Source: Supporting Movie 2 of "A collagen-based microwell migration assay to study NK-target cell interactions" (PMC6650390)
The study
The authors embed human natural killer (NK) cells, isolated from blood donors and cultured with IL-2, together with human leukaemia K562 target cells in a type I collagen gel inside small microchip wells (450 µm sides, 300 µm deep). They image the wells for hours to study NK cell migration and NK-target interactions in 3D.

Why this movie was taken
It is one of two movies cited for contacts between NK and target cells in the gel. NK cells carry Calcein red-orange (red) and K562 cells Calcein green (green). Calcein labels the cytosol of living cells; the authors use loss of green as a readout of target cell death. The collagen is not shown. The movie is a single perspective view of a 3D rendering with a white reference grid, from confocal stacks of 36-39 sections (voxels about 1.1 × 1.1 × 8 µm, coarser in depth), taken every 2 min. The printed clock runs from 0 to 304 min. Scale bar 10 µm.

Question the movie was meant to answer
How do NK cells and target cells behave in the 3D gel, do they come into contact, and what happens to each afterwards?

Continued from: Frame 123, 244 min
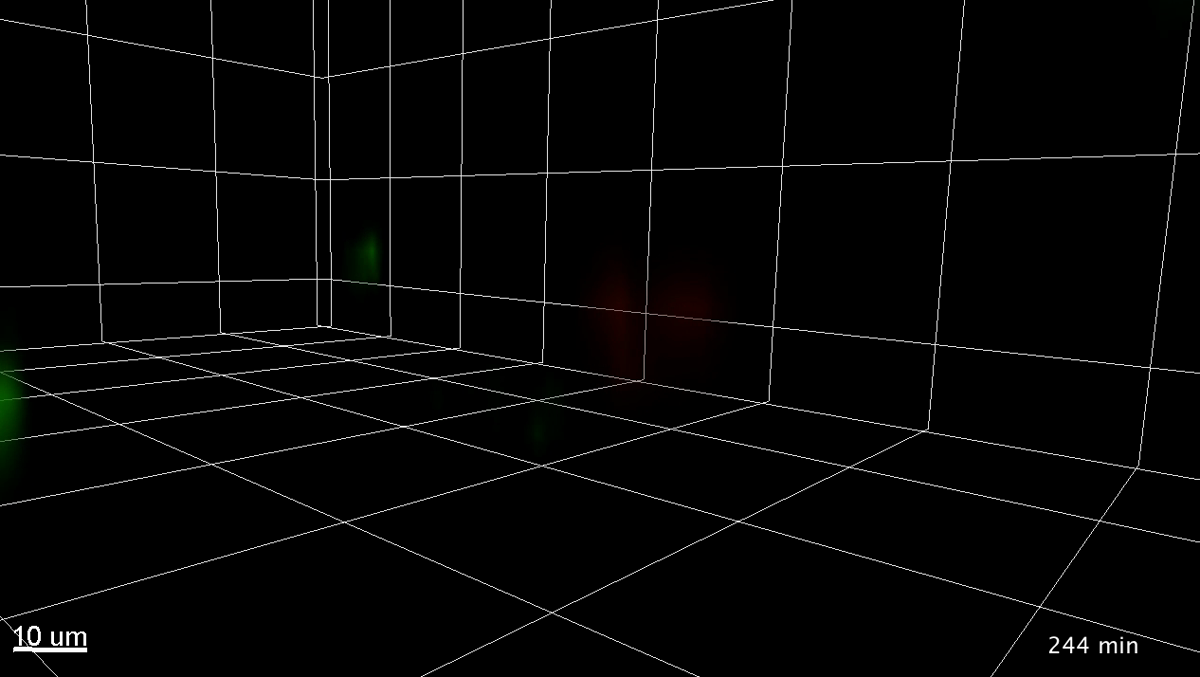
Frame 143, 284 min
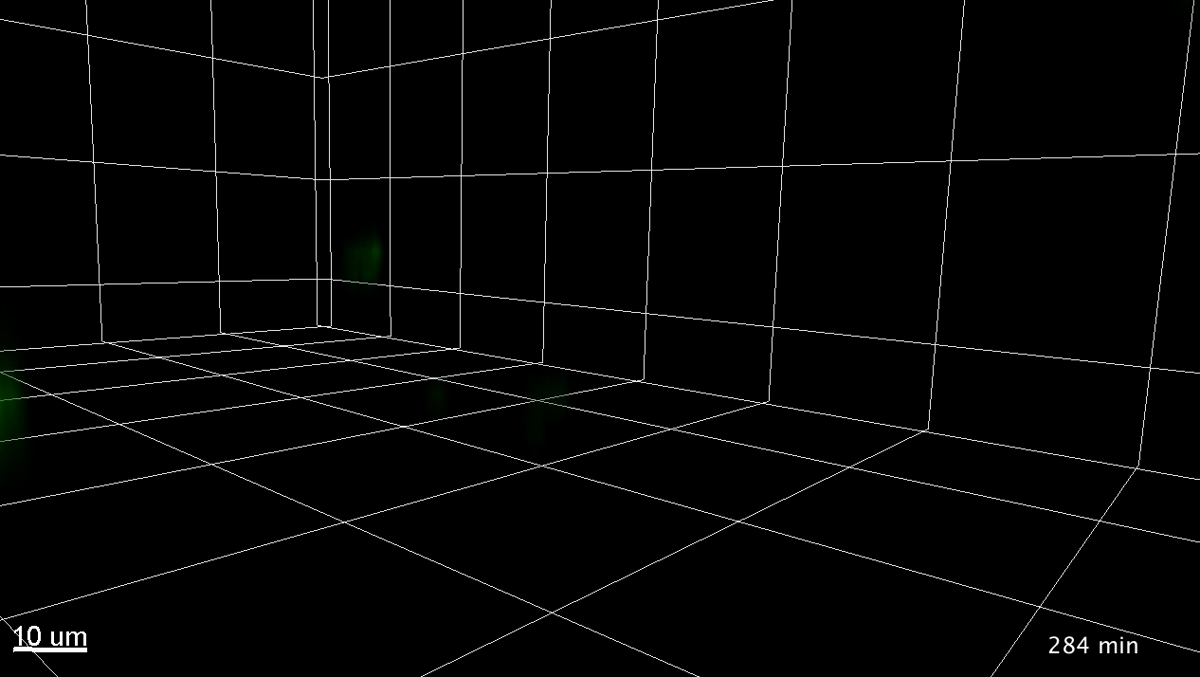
The NK cell finishes its search of this region by running out of it, without attacking a second target. By 246 min the two patches have given way to one broad body, which favours my reading of one cell straddling the mesh over division or a second NK cell. Probably one actin front won and rear contraction drew in the other lobe. The cell then makes a fast, persistent run away from all the K562 cells, about 20 µm between 244 and 248 min as seen from above in the companion movie (Supporting Movie 3). At 250 to 252 min it has a taller front and a dim trailing flank or tail, which it has retracted by 256 min. It crosses the edge of the view between 260 and 262 min and is gone by 264 min, so it leaves alive with its calcein retained.

The edge and distant K562 cells are dimmer by 284 min but keep their places, with no NK cell visible nearby. The decline fluctuates and affects both, so bleaching or slow dye loss fits better than the abrupt lysis seen earlier. The remnant and faint body still flicker near the detection limit, consistent with dead debris held in the collagen.

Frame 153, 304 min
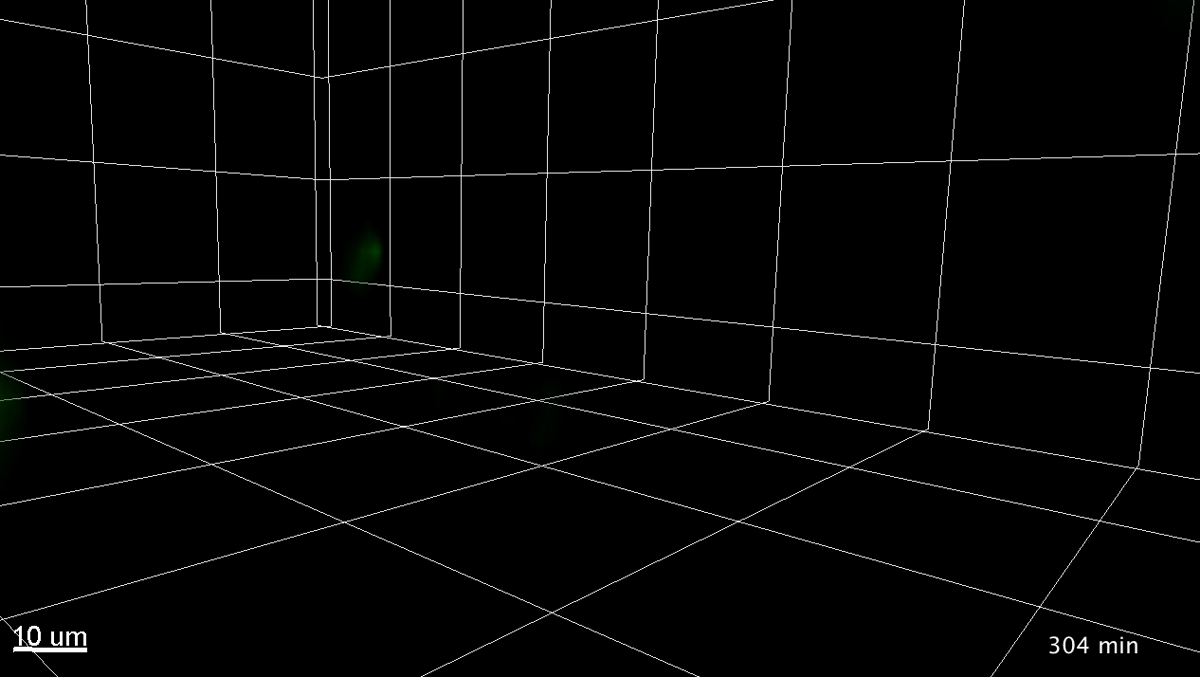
With no NK cell in view, the two remaining K562 cells survive through 304 min by the calcein readout. The distant one keeps remodelling in place: its dye splits into two patches by 290 min, draws into a slim upright shape by 294 min, then broadens and tilts again. These reversible changes suggest a cortex still being reworked by actin and myosin rather than progressive blebbing. The target has now held dye for about 270 min since the first NK cell passed it, so that passage was very probably not a lethal hit.

The edge target fluctuates from step to step, brighter at 290 and 302 min and dim at 304 min, on top of a slow decline. It is only partly in view, so a small shift or slow dye loss fits better than sudden lysis. The central cell's remnant and the faint body flicker near background, with no recovery of dye.

Overall, one K562 cell lysed, after about 10 min with an NK cell at its side. This supports contact-dependent killing, but a single event cannot prove it.

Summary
NK cells hunt by crawling through collagen, with one actin front probably outcompeting others and rear contraction pulling the body in. Recognition at a synapse can release perforin and granzymes, and a ruptured target loses its calcein. K562 cells mostly stayed in place, so encounters depended on NK motility. The distant NK cell passed its weakly labelled neighbour around 24-38 min, apparently without harm, and left view by 84 min. The nearer one first wandered away, then approached the central K562 cell from 88 min. Its overlap with that cell at 118-126 min was only in depth; the companion view from above (Supporting Movie 3) puts the first possible contact at about 128 min. It stayed beside the target, lay flush against it at 138 min, and the target lost about 97% of its remaining dye by 140 min. The killer pulled away by 144 min, kept its own calcein, roamed without touching the faint body again and left view between 260 and 264 min. Two K562 cells, the edge and distant ones, dimmed gradually but still held calcein at 304 min. The recording runs to 320 min, with another NK cell appearing high above the distant target from 308 min and no contact or lysis seen.

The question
The movie answers this well for one pair of cells. NK migration is clear: cells probe, reverse and make persistent runs, while targets reshape in place (0, 28 and 86 min). This perspective alone cannot prove contact, because cells 10-14 µm apart overlapped in it at 118-122 min; together with the view from above it strongly supports contact by 138 min, after about 10 min alongside. Outcomes are clear. The central K562 cell is bright at 86 min, still bright at 138, a faint remnant by 140 and not recovered at 178 or 304. Its NK cell survives and moves on. The distant NK cell's pass at 24-34 min had no detectable lethal outcome, and whether it touched is unresolved. One lysis supports contact-dependent killing but cannot establish its frequency, or that the NK cell caused it.

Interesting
First, lysis came about 10 min after the first possible contact and within 2 min of the tightest apposition. The lethal hit may have come late, or early with a delay. Several smaller hits could also add up, as shown for cytotoxic T cells on solid-tumour targets (PMC8410835). Confidence in contact is high, in the timing of the hit low. Imaging lytic granules, target calcium and a membrane-impermeant death dye would time it; perforin-deficient NK cells would test the mechanism. The abrupt, near-complete dye loss matches the fast class of NK kills, about 30% in other work (PMC2980494).

Second, the distant NK cell passed its target closely without stopping. It may have missed in depth, been poorly cytotoxic or met a target with few activating ligands. Confidence in survival is high, in contact low. Finer depth sampling and a membrane dye, with staining for NKG2D ligands and for B7H6, a major trigger for killing of K562 (PMC6917608), could separate these.

Third, the nearer NK cell repeatedly split its cytosol between two lobes before turning or running, notably at 70 and 238-244 min, and at 202 min when it was partly out of view. Competing fronts at collagen forks could set its search path. Confidence is moderate. Imaging actin and fibres together while varying collagen density or inhibiting myosin would test this.

